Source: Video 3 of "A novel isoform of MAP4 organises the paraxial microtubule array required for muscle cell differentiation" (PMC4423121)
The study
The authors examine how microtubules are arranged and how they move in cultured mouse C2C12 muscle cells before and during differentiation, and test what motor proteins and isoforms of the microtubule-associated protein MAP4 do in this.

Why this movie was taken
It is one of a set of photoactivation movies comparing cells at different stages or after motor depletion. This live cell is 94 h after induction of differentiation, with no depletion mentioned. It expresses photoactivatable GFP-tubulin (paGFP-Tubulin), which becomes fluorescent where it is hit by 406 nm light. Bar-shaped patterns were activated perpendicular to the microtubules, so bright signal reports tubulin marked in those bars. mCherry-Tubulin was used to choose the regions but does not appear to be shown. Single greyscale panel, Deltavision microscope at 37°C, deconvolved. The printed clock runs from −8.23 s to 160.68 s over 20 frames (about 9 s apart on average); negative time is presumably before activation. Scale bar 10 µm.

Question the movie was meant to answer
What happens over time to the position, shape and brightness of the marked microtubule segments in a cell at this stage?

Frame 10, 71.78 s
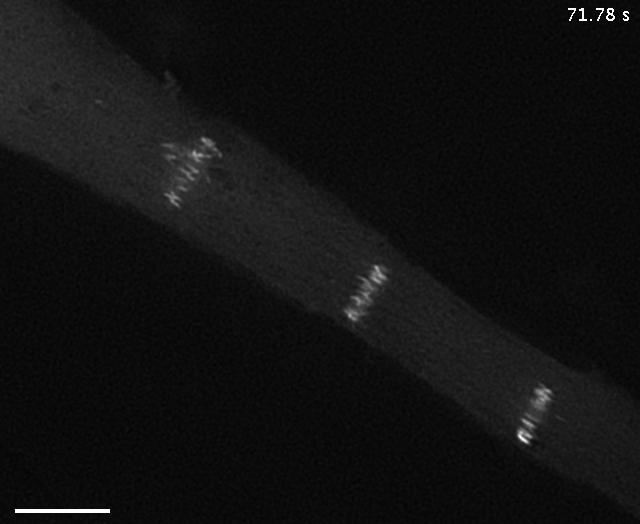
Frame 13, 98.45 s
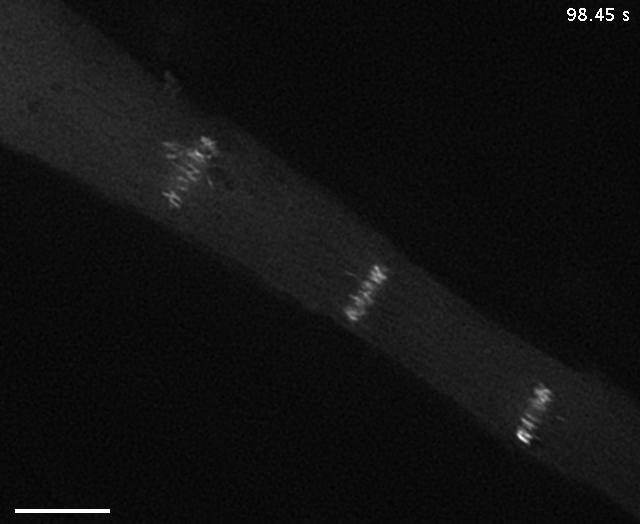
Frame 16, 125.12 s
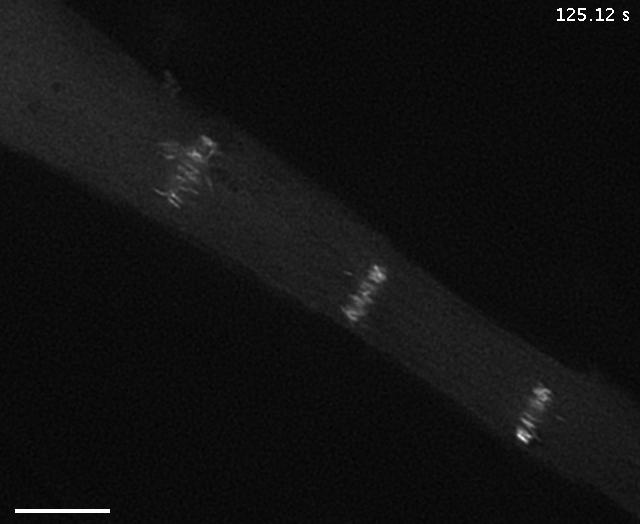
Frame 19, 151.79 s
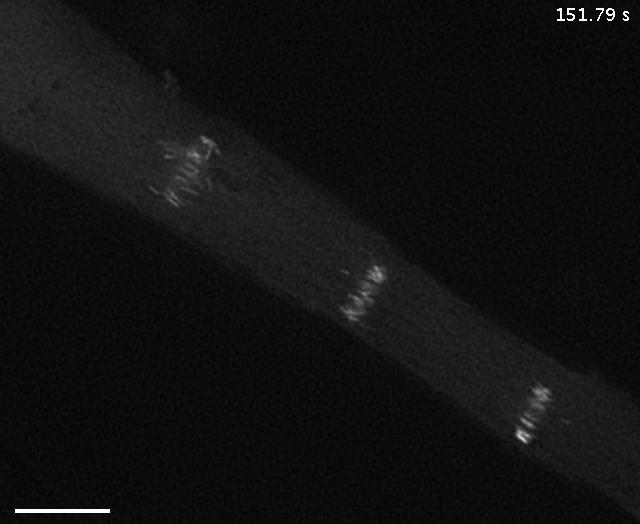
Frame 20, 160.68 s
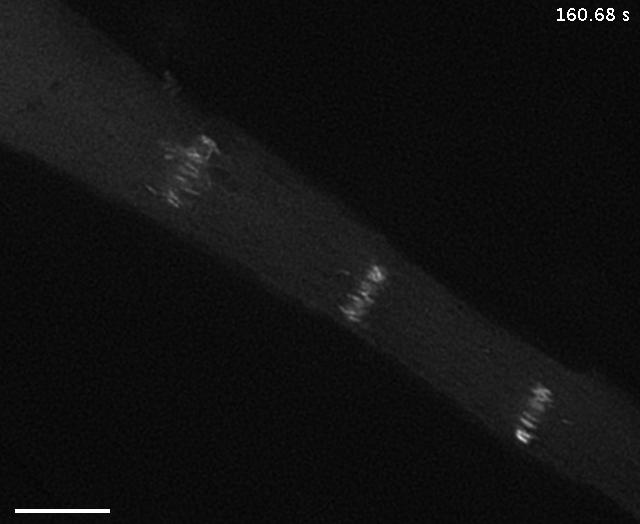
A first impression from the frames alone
Single marked microtubules or thin bundles creep out of bars whose neighbours stay locked, in stop-and-go steps. Seen: a thin streak separates from the second bar and moves ahead of it toward the wide end. Later another leaves the first bar the same way, and its trailing end clears the bar. Both move at about 0.03-0.06 µm/s with pauses, while streaks within about a micrometre of them barely shift. Known: a mark on a polymer lattice cannot advance by plus-end growth, so separation of a whole segment indicates transport of polymer. Inference: holding acts on each filament separately (crosslink number, length or polarity of neighbours) rather than through a gel that freezes everything. Motors may be continuously loaded and slip only when crosslinks let go.

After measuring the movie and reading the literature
Lone microtubule pieces slip out of held bars
In one maturing muscle cell, three marked microtubule pieces slide slowly and unevenly away from glowing bars, in both directions along the cell, while most of the two narrower bars stays almost still; the source paper already shows and counts this rare residual sliding.

No motor, MAP4 or polarity test and no z-stack exists for this cell, so drive and brake stay untested; what can be checked is whether pieces of polymer move, and they do.

In this single 94 h muscle cell, one thin streak leaves the second bar at about frame 10 and another leaves the lower end of the first bar from about frame 14, both toward the wide end. A third, missed by the first reader, appears on the narrow-end side of the third bar between frames 6 and 8. Both ends move in three of three. The second-bar streak travels at about 0.04 µm/s until 107 s, then about 0.01. The first-bar streak averages 0.034 µm/s, stretching as it leaves; the dark gap behind it then advances from about 0.95 to 1.9 µm and deepens almost to background. Rear-end advance means polymer was carried, not just extended.

Two parts of the first reader's account need narrowing. Stop-and-go is clear in one of three: the third-bar piece rests for about 89 s and then jumps about 0.5 µm. Pauses of the other two are close to measurement error. And neighbours are nearly still in the second and third bars (24 of 28 thin strips shift under 0.4 µm) but not in the first, where 5 of 13 exceed it and segments visibly lengthen and curve, although some of those values are tracing jumps. Stage drift is about 0.05 µm and cannot explain the streaks. Focus change remains a possible account of how the third-bar piece first appears.

The best explanation is residual sliding of individual microtubules or thin bundles not held in the crosslinked array. The source paper reports it. It cites this movie for the low frequency and speed of sliding, marks sliding events in the 95 h row of Figure 1E, by eye the third bar here, and plots frequency and velocity in Figure 1G and H. Its Methods count any fragment that moves over 0.5 µm and give events of 15-20 s. Figure 4 shows more sliding without oMAP4, and Figure 7 shows crosslinked bundles holding in vitro while single filaments glide, with about a quarter driven apart. Streaks also appear by eye in all five other movies opened, so they are not special to this stage.

What is left is small: a pause length and a neighbour comparison from one cell. They suit filament-by-filament holding but equally suit filaments that were never crosslinked.

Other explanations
1. Focus change or tilt (about 5% for A and B, 15-20% for C's first appearance). Against: A and B leave over successive frames with moving rear ends; both ends of C jump later. For: C is first seen already outside the bar, and no z-stack exists.
2. Growth or reuse of activated tubulin (under 5%). Against: rear ends advance in 3 of 3. For: B lengthens for several frames while leaving.
3. Stage or cell drift, or contraction (under 2% for the streaks). Against: debris about 0.05 µm, bars about 0.1-0.25 µm median, A and B more than 1 µm. It may explain the general creep of bars 2 and 3.
4. Deconvolution or noise (under 2%). Against: A persists at 5-14 SD.
5. Cortex-anchored motors, drag by cargo, or actomyosin rather than microtubule-microtubule sliding (about 20%, not separable here).

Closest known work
Nearest is the source, PMC4423121 (opened): same movie, same kind of event, frequency, speed, axial direction and the crosslinker mechanism. Left over: pause times and the comparison with neighbouring strips, from one cell.
PMC7021487 (opened passages): photoconverted microtubules slide in Drosophila S2 cells and neurons; kinesin-1 carries it out in S2 cells and Pavarotti inhibits it. Same: sliding restrained by a microtubule-binding protein. Different: bulk fraction leaving the zone, not single pieces.
PMC9635824 (abstract and keyword lookup only): dynein-fuelled retrograde flow of the whole array in neurites; here lone pieces move both ways.
PMC6200392 (abstract only): PRC1/Kif4A sliding and stalling depends on bundle geometry in vitro.
PMC4739764 and PMC3762337 (abstracts only): kinesin-1 and dynein slide microtubules.

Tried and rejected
Threshold labelling merged streaks with bars or lost them. The first edge tracker lost B after frame 18 and C before frame 19 because its window reached the bar; paths were redrawn in a check, where fits still failed for A at frame 13 and for B's rear end. B's rear end was then read from raw line profiles. My earlier statement that strips of all bars shift at most 0.37 µm came from wide strips that averaged neighbours; thinner strips show it is not true of bar 1. My earlier statement that V4 shows no streak was from six frames; more frames show a small one. Movement only toward the wide end was rejected because of C. Five literature queries found no paper on pause times of single filaments in a myotube array.

